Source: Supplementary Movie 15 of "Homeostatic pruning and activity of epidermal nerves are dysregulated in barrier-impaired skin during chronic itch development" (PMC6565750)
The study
The authors image sensory nerves in the ear skin of living, isoflurane-anaesthetised mice, comparing normal mice with Spade mice, whose Jak1 point mutation impairs the epidermal barrier and leads to spontaneous itchy dermatitis. They follow nerve shape, tight junctions and nerve calcium.

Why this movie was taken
It is part of the calcium imaging of epidermal nerves in Spade mice over 8 weeks old whose ear had no visible lesions (score 0). Nav1.8-Cre drives tdTomato (red, marks the nerve fibres) and the calcium sensor GCaMP3 (green, brighter when calcium rises) in sensory neurons; overlap looks orange to yellow. Intravital multiphoton stacks, shown as 3D renderings inside a box outline; projection depth 45 µm. Two panels, both Spade: left, an epidermal nerve ending; right, epidermal nerve fibres. Whether they come from the same field is not stated. One stack every 90 s; clock h:mm:ss, 0:00:00 to 1:57:00. Scale bars 10 µm.

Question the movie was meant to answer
How do calcium level and fibre shape in epidermal nerves behave over about two hours in Spade skin without visible lesions?

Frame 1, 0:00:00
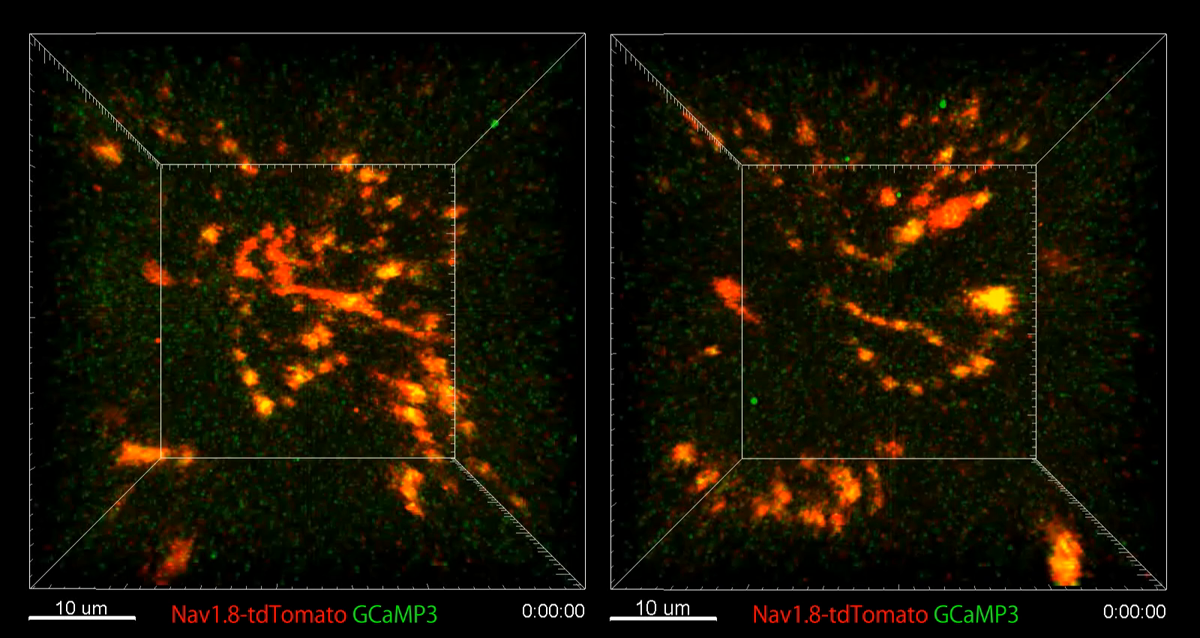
The parts filmed here are the outermost branches of Nav1.8 sensory neurons, mostly nociceptors and itch-sensing C fibres. Their cell bodies lie in distant ganglia, while their bare endings thread between unlabelled keratinocytes. Normally the tight junctions of the granular layer seal the tissue above them, and in other work endings are pruned as keratinocytes move outward, keeping them below that seal. A stimulus that opens TRP or other channels depolarises the ending, and Nav1.8 helps sustain firing. Calcium then enters through those channels and voltage-gated ones, brightening GCaMP3, while tdTomato reports fibre shape regardless of activity. In Spade skin, overactive JAK1 signalling makes the barrier leaky before lesions show (PMC9932461), so the movie asks whether endings are already firing or remodelling.

At the start, one ending runs as a continuous process to a hooked, branched tip dominated by tdTomato, suggesting relatively low calcium there. Other fibres, in both panels, appear as strings of beads. They could be varicosities on links too thin to resolve, fragments of broken fibres, or fibres rising through the epidermis and seen end-on. Several beads and one compact swelling among the fibres carry much more GCaMP3 relative to tdTomato, so calcium may be raised locally. A single time point cannot separate a transient from steady elevation or uneven sensor content.

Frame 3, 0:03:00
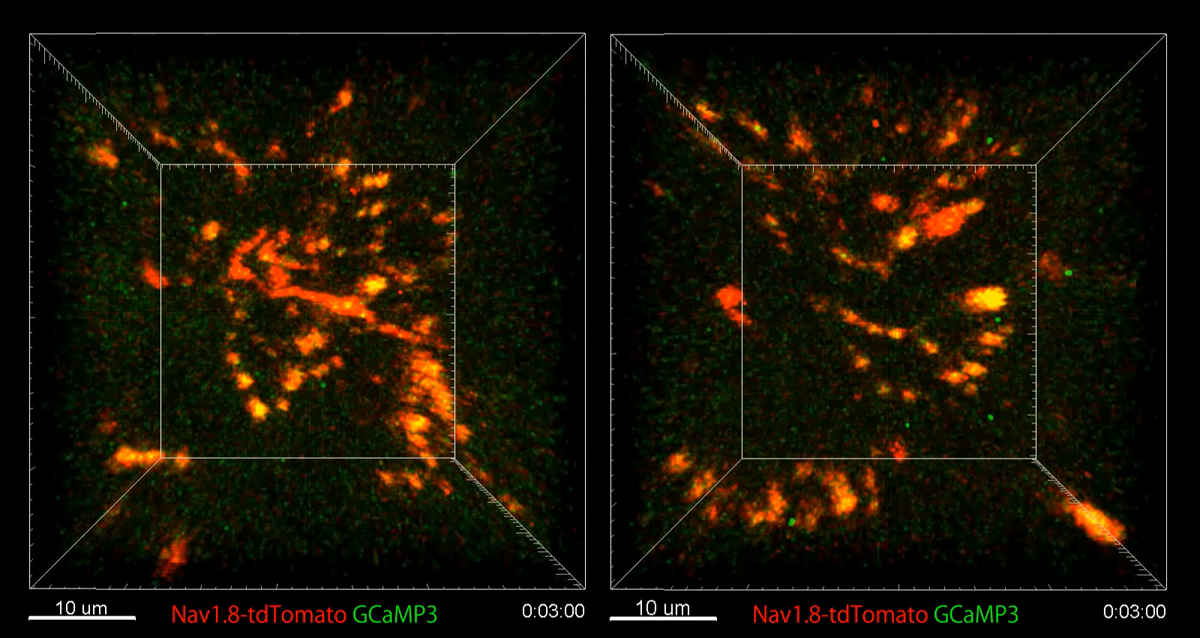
Calcium holds a stable pattern over these three minutes. The compact swelling among the beaded fibres stays the most GCaMP3-rich structure in all three stacks, while the hooked ending stays dominated by tdTomato. GCaMP3 signals from single bursts usually fade within seconds, so an isolated transient is an unlikely explanation for the swelling. It may hold raised calcium, fire repeatedly, or simply contain more sensor, and sampling every 90 s would miss brief events between stacks.

The fibres mostly keep their course, and the bead chains remain recognisable. The ending's hook holds its form until 0:01:30, then looks more angular with straighter arms by 0:03:00. Actin-driven remodelling could bend a fine tip this quickly, but neighbouring beads shift or smear in the same stack, so slight tissue movement during slice-by-slice scanning may explain it. The large profile at the margin of the other panel, which looks reoriented by 0:01:30, is equally ambiguous. Neither is clear growth or retraction.

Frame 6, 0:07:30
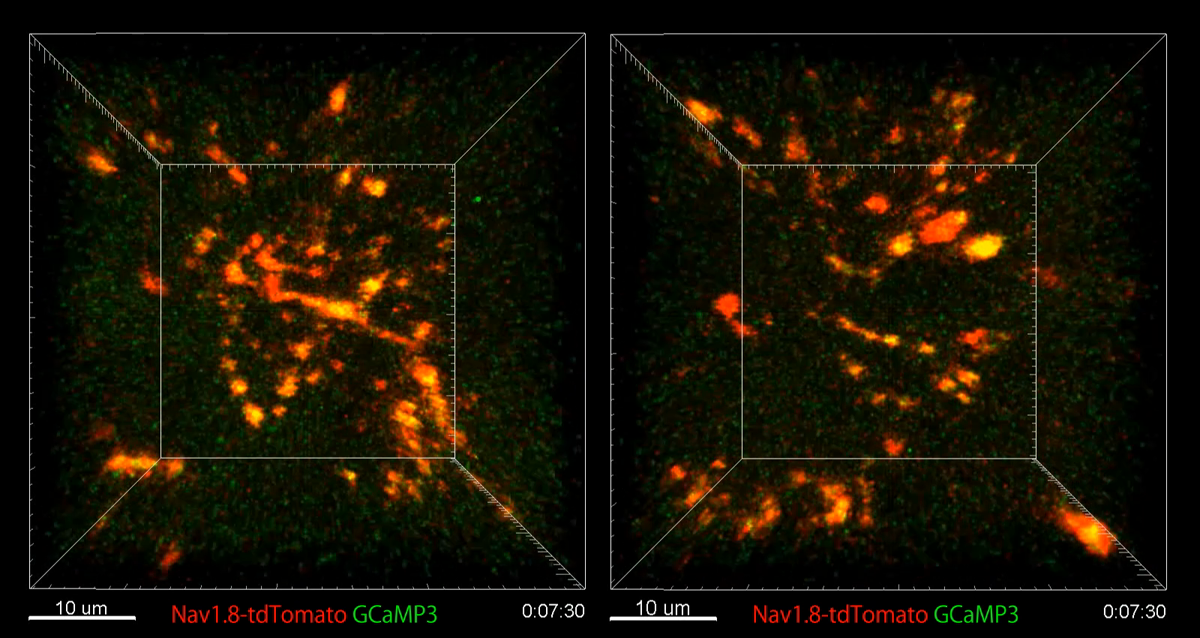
The GCaMP3-rich swelling is mobile. Between 0:03:00 and 0:07:30 it travels roughly 4–5 µm in projection toward the large tdTomato-rich profile, mostly before 0:06:00, then slows beside it. Nearby bead chains largely hold their places, so tissue drift cannot explain this. The earlier reading of a swelling among the fibres now looks too static: it could be the moving tip of an ending, or a nerve fragment carried by an unlabelled immune cell. About 1–2 µm/min would suit either, and no connecting process is visible. Its GCaMP3 signal stays strong throughout, consistent with sustained high calcium, though sensor content or autofluorescence could contribute.

The ending has its first recorded calcium rise at 0:07:30: GCaMP3 climbs about 20–30% relative to tdTomato along the whole visible shaft, most brightly mid-shaft and only slightly in the hook. The neighbouring bead chains do not brighten, so this belongs to the ending, probably calcium entry during firing. The hook also looks more beaded in that stack; this may be early remodelling or fragmentation, but one stack cannot establish it.

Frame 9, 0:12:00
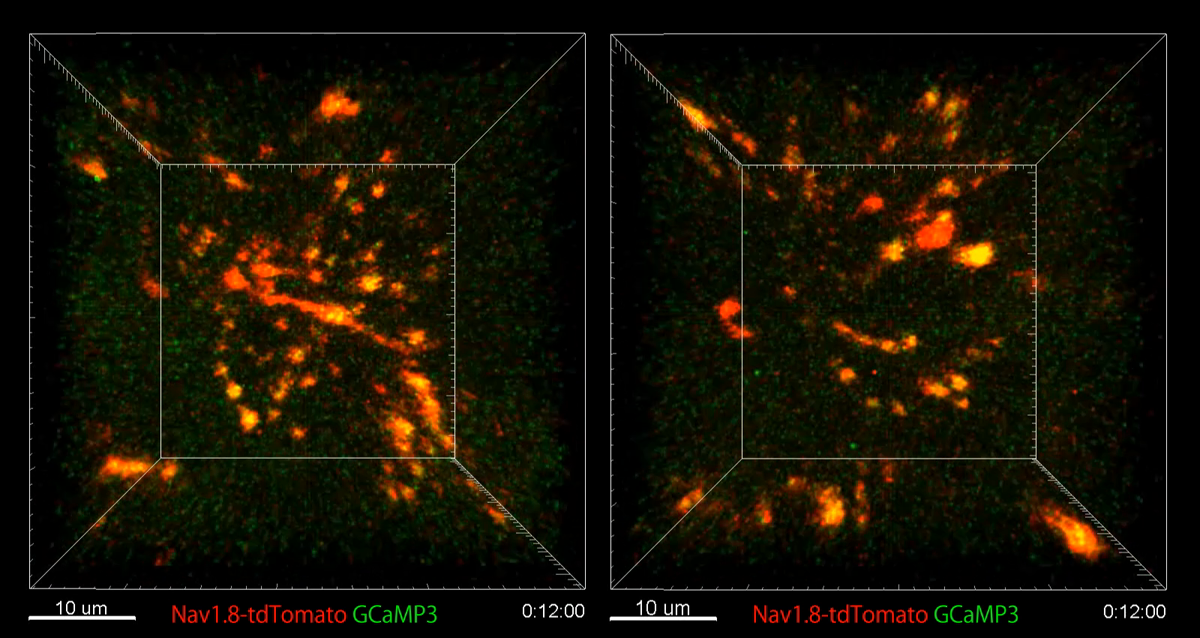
Individual beads are rearranging while most of the network holds. Among the beaded fibres, a tdTomato-rich bead travels about 5 µm in projection between 0:07:30 and 0:10:30, then lies against a cluster of nearly stationary beads. A separate bead closes the gap to a short fibre by 0:09:00 and stays there. Probable causes include transport of a varicosity along a thin process too dim to see, or retraction or displacement of a nerve fragment; no growth cone or carrier cell is visible.

The GCaMP3-rich swelling is now nearly parked beside the large profile yet still strong, so its signal does not depend on movement. A short curved fibre nearby fades by 0:12:00 in both markers, suggesting thinning, breakage or movement out of view rather than falling calcium.

The hooked ending keeps its shaft, where the calcium rise has ended by 0:09:00, within one stack interval, leaving only a small GCaMP3-rich spot. Its hook looks continuous again at 0:09:00, weakening my fragmentation reading, though its tip is more bulbous by 0:12:00.

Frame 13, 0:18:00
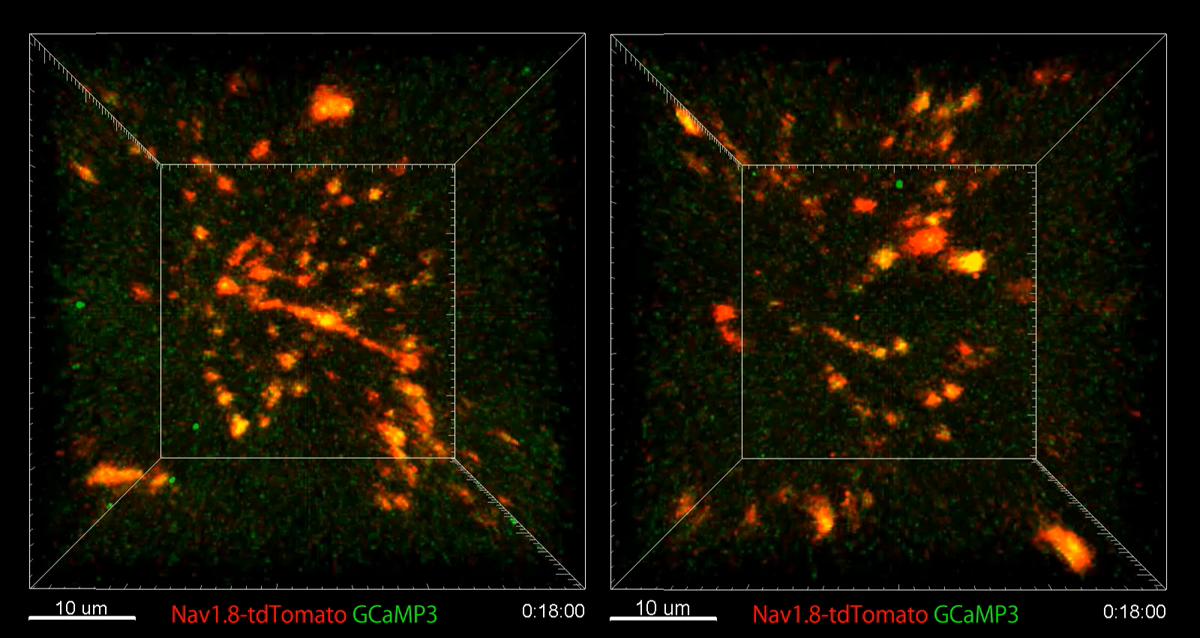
The ending has a calcium rise that starts at its tip, while small parts of the fibre network move back and forth. At 0:13:30 GCaMP3 climbs about 30% relative to tdTomato in the hook alone; by 0:15:00 the shaft has joined along its whole visible length, and by 0:16:30 both are low again. The bead chains stay unchanged, so this fits channel opening or firing that began near the tip, although 90 s steps cannot time the spread.

The GCaMP3-rich swelling was only pausing, not parked as I suggested: it moves about 2.5 µm away from the large tdTomato-rich profile by 0:13:30, then returns most of the way by 0:18:00 while that profile barely shifts. It stays GCaMP3-rich throughout, so its signal does not track its direction. A tdTomato-rich bead, probably the earlier arrival, rests in the bead cluster until 0:15:00, then lies about 3–4 µm away by 0:16:30. Such reversals argue against steady one-way retraction; bidirectional transport, a probing tip or carriage by an unlabelled cell remain possible.

The ending's bulbous tip resolves into short, separated arms by 0:18:00, possibly local remodelling.

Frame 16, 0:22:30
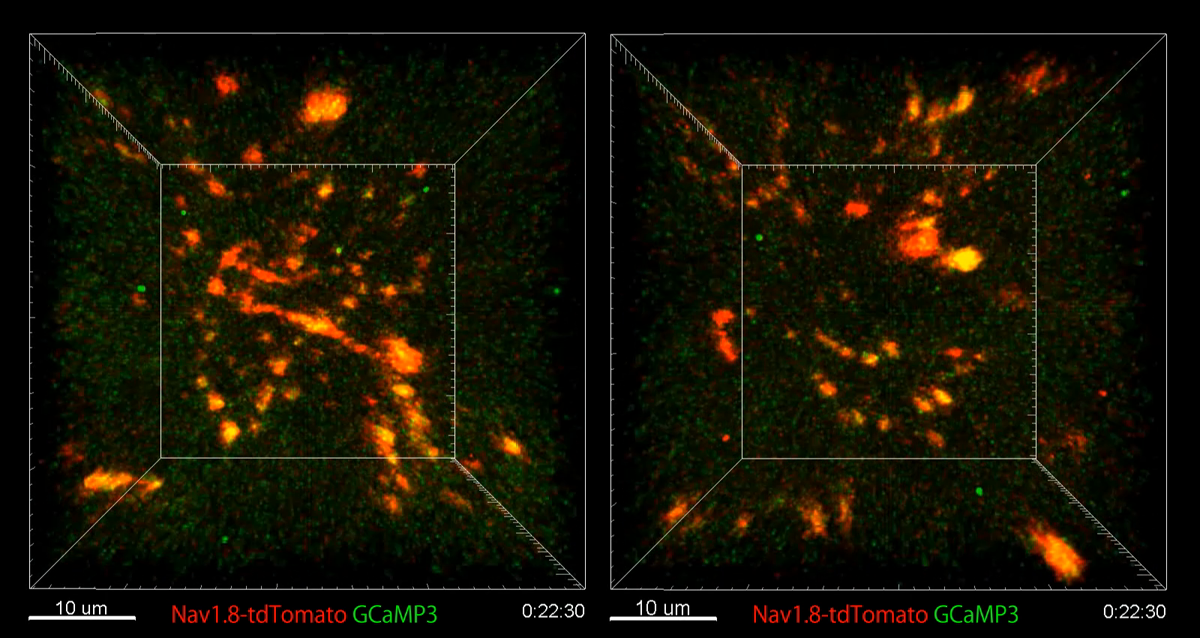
The nerve ending is reshaping locally at both ends of its visible shaft, with a modest calcium rise in between. At its hook, a small loop is visible at 0:19:30, then opens into two elongated arms by 0:22:30, so the separated pieces noted at 0:18:00 were not a lasting break. At 0:21:00 GCaMP3 rises relative to tdTomato by about 30% mid-shaft and about 15% on either side of it, but hardly in the hook, and is fading by 0:22:30. Where the shaft meets the beaded fibres, the junction enlarges abruptly between 0:21:00 and 0:22:30. This bulge is rich in tdTomato, so it probably reflects gathering of axonal material or converging beads rather than calcium; whether the rise just before it mattered cannot be told.

Among the other fibres, the small GCaMP3-positive bead beside the large profile disappears in both markers between 0:19:30 and 0:21:00. Falling calcium alone cannot explain that; it may have merged with the profile, moved away or broken down. The most GCaMP3-rich swelling stays strong and nearly still, so its signal again persists without travel.

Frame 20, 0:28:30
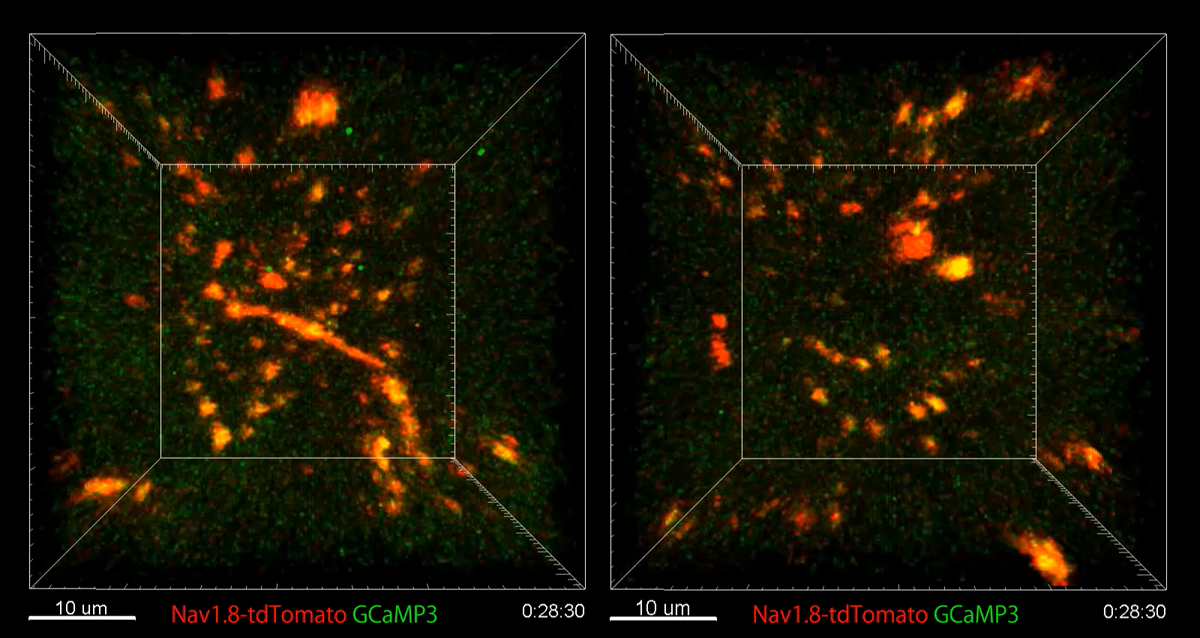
The ending is reshaping in opposite ways at its two ends, and only a slight calcium rise accompanies it. The junction bulge persists at 0:24:00, lies about 4 µm farther along the bead chain by 0:25:30, then spreads into a slender continuation of the shaft by 0:28:30. It was therefore a passing load rather than a lasting swelling, which fits axonal cargo or cytoplasm moving along the fibre, or a folded segment straightening. GCaMP3 stays at its resting share of tdTomato in shaft and hook until 0:27:00, then rises by about 10–20% in both at 0:28:30, so the bulge moved before that rise.

At the hook, the two elongated arms shorten and gather into compact, separate pieces by 0:28:30, while the shaft stays continuous. Retraction or beading of thin branches is likely; pruning is possible, but earlier gaps here closed again.

In the other panel, the GCaMP3-rich swelling backs about 2.5 µm from the large profile by 0:27:00, then returns most of the way by 0:28:30. This second excursion suggests a tethered or probing structure more than a freely migrating cell.

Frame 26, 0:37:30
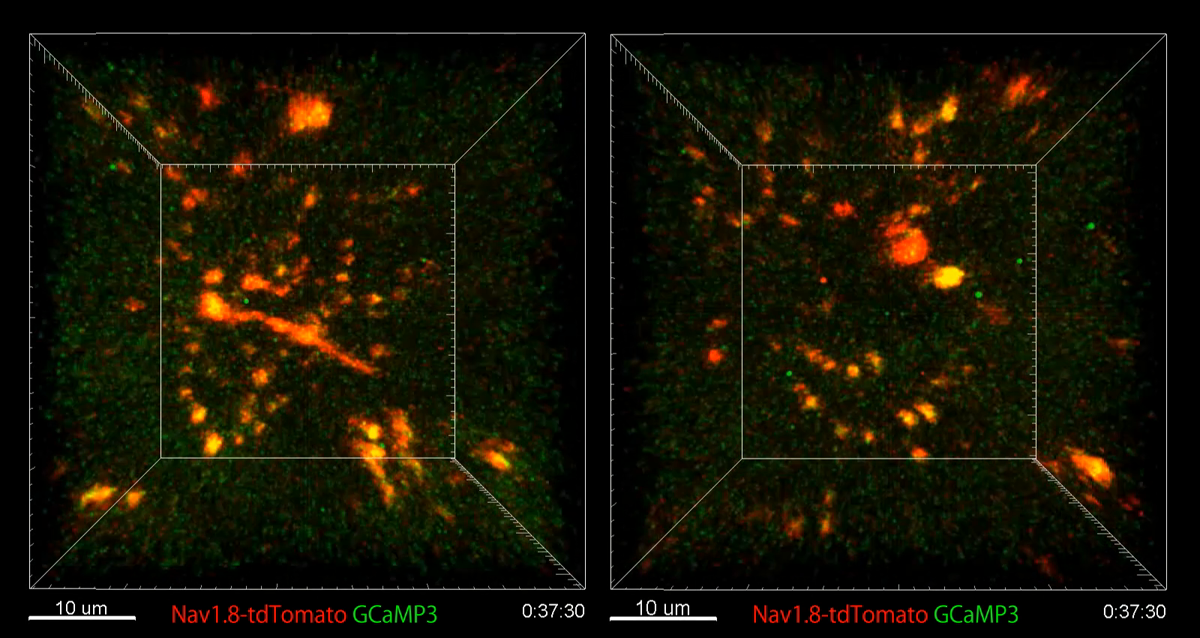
The nerve ending has a calcium rise lasting two stacks while it loses visible continuity with the beaded fibres. The slender continuation formed by 0:28:30 becomes ragged, and a gap at that end of the shaft persists from about 0:31:30, while the beads beyond gather into shorter clusters. Retraction, severing or thinning below detection could explain this; the gap's persistence makes pruning more plausible, without proving it. At 0:33:00 and 0:34:30, just after the gap appears, GCaMP3 is about 20–30% higher relative to tdTomato along the whole shaft, and the tip peaks in the second stack; both have fallen by 0:36:00. At the hook, a short arm extends by 0:31:30, then shortens as a compact bulb builds up. The bulb alone brightens again in GCaMP3 at 0:37:30, a local rise with little change in the shaft.

The GCaMP3-rich swelling makes a third excursion, moving off by 0:30:00, meeting the large profile by 0:33:00 and separating again, which strengthens the tethered or probing reading. A large marginal fibre segment nearly vanishes in both markers between 0:34:30 and 0:36:00; at the volume's edge, displacement out of view is as likely as breakdown.

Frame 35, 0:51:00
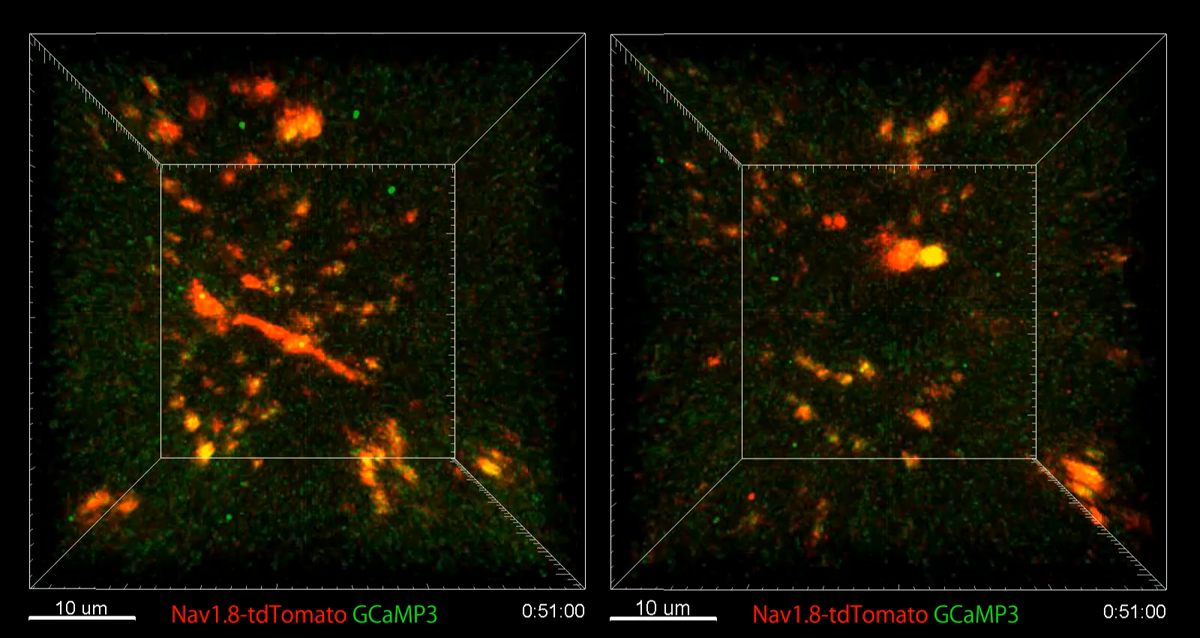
The ending now has brief calcium rises that differ in where they are strongest, and its tip separates from the shaft. At 0:42:00 the compact terminal bulb and the nearest shaft brighten in GCaMP3, with little change farther along, while the shaft looks thin and patchy. By 0:45:00 calcium is low and the shaft has recovered, so that was not lasting breakage. At 0:46:30 the rise covers the whole shaft and tip, and a GCaMP3-rich bulge stands out mid-shaft; it has largely gone by 0:48:00. A weaker rise follows along the whole ending at 0:49:30. The short fibre beside the tip, lying where one arm of the hook condensed, joins at 0:42:00 and 0:46:30 and so may be part of the same ending. Repeated channel opening or firing could produce this; moving axonal material contributes to the bulge, because its shape changes too.

A narrow gap between tip and shaft opens by 0:46:30 and persists to 0:51:00. In other neurons, local calcium can activate calpain and cut the cytoskeleton, so calcium-linked pruning is plausible, but thinning below detection would look the same.

The GCaMP3-rich swelling returns to the large profile and stays against it from 0:45:00, still strong, so its calcium remains unlike the ending's transients.

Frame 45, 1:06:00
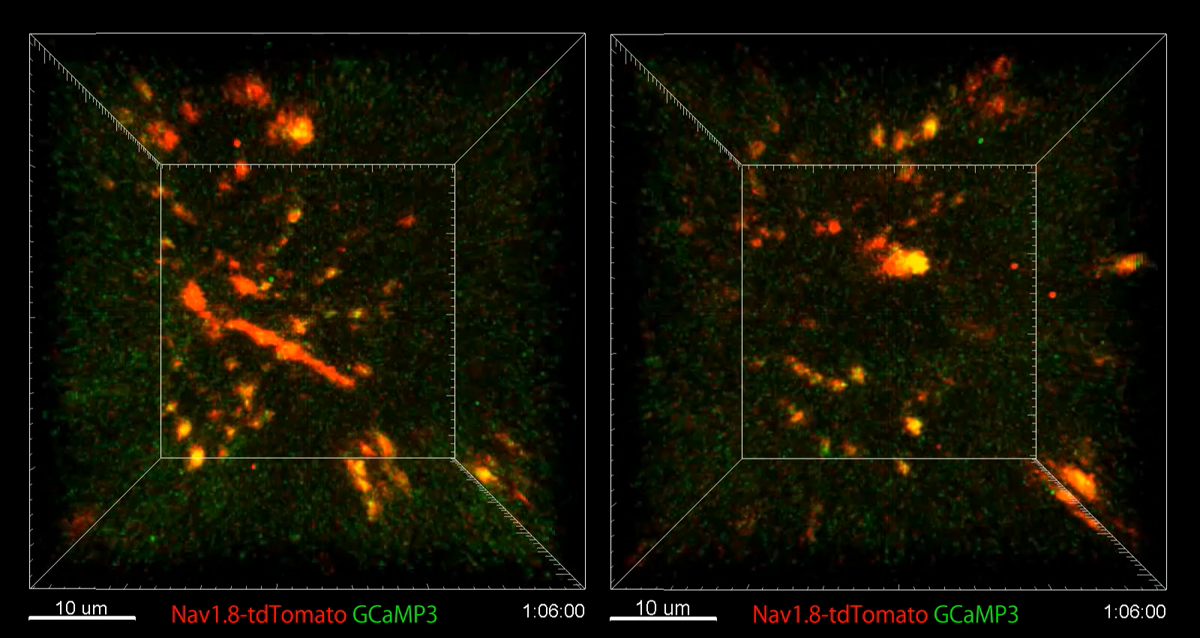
The nerve ending has repeated calcium rises and rejoins its separated tip, so the gap I linked to pruning was not a lasting cut. At 0:54:00, GCaMP3 rises by about 30–50% relative to tdTomato in the terminal bulb, along the shaft and in the short fibre beside it, and most of this has faded by 0:55:30. A weaker rise at 0:58:30 favours the bulb and nearest shaft. At 1:04:30 a strong one fills the bulb, the nearest shaft and the short fibre but largely spares the far shaft, and is gone by 1:06:00. Bursts of firing with calcium entry could do this; the tip-weighted rise suggests that some start near the tip, and the short fibre's part suggests a shared branch or stimulus, though neither is visible.

The bulb elongates toward the shaft by 0:58:30, and the two look continuous at 1:01:30 and 1:03:00. By 1:06:00 the bulb is compact again and the link thin. The terminal probably redistributes its contents through a connection that sometimes thins below detection.

The GCaMP3-rich swelling stays against the large profile and shifts less than 1 µm onto it by 1:06:00, broadening while still strong. Fusion or overlap in depth would look alike.

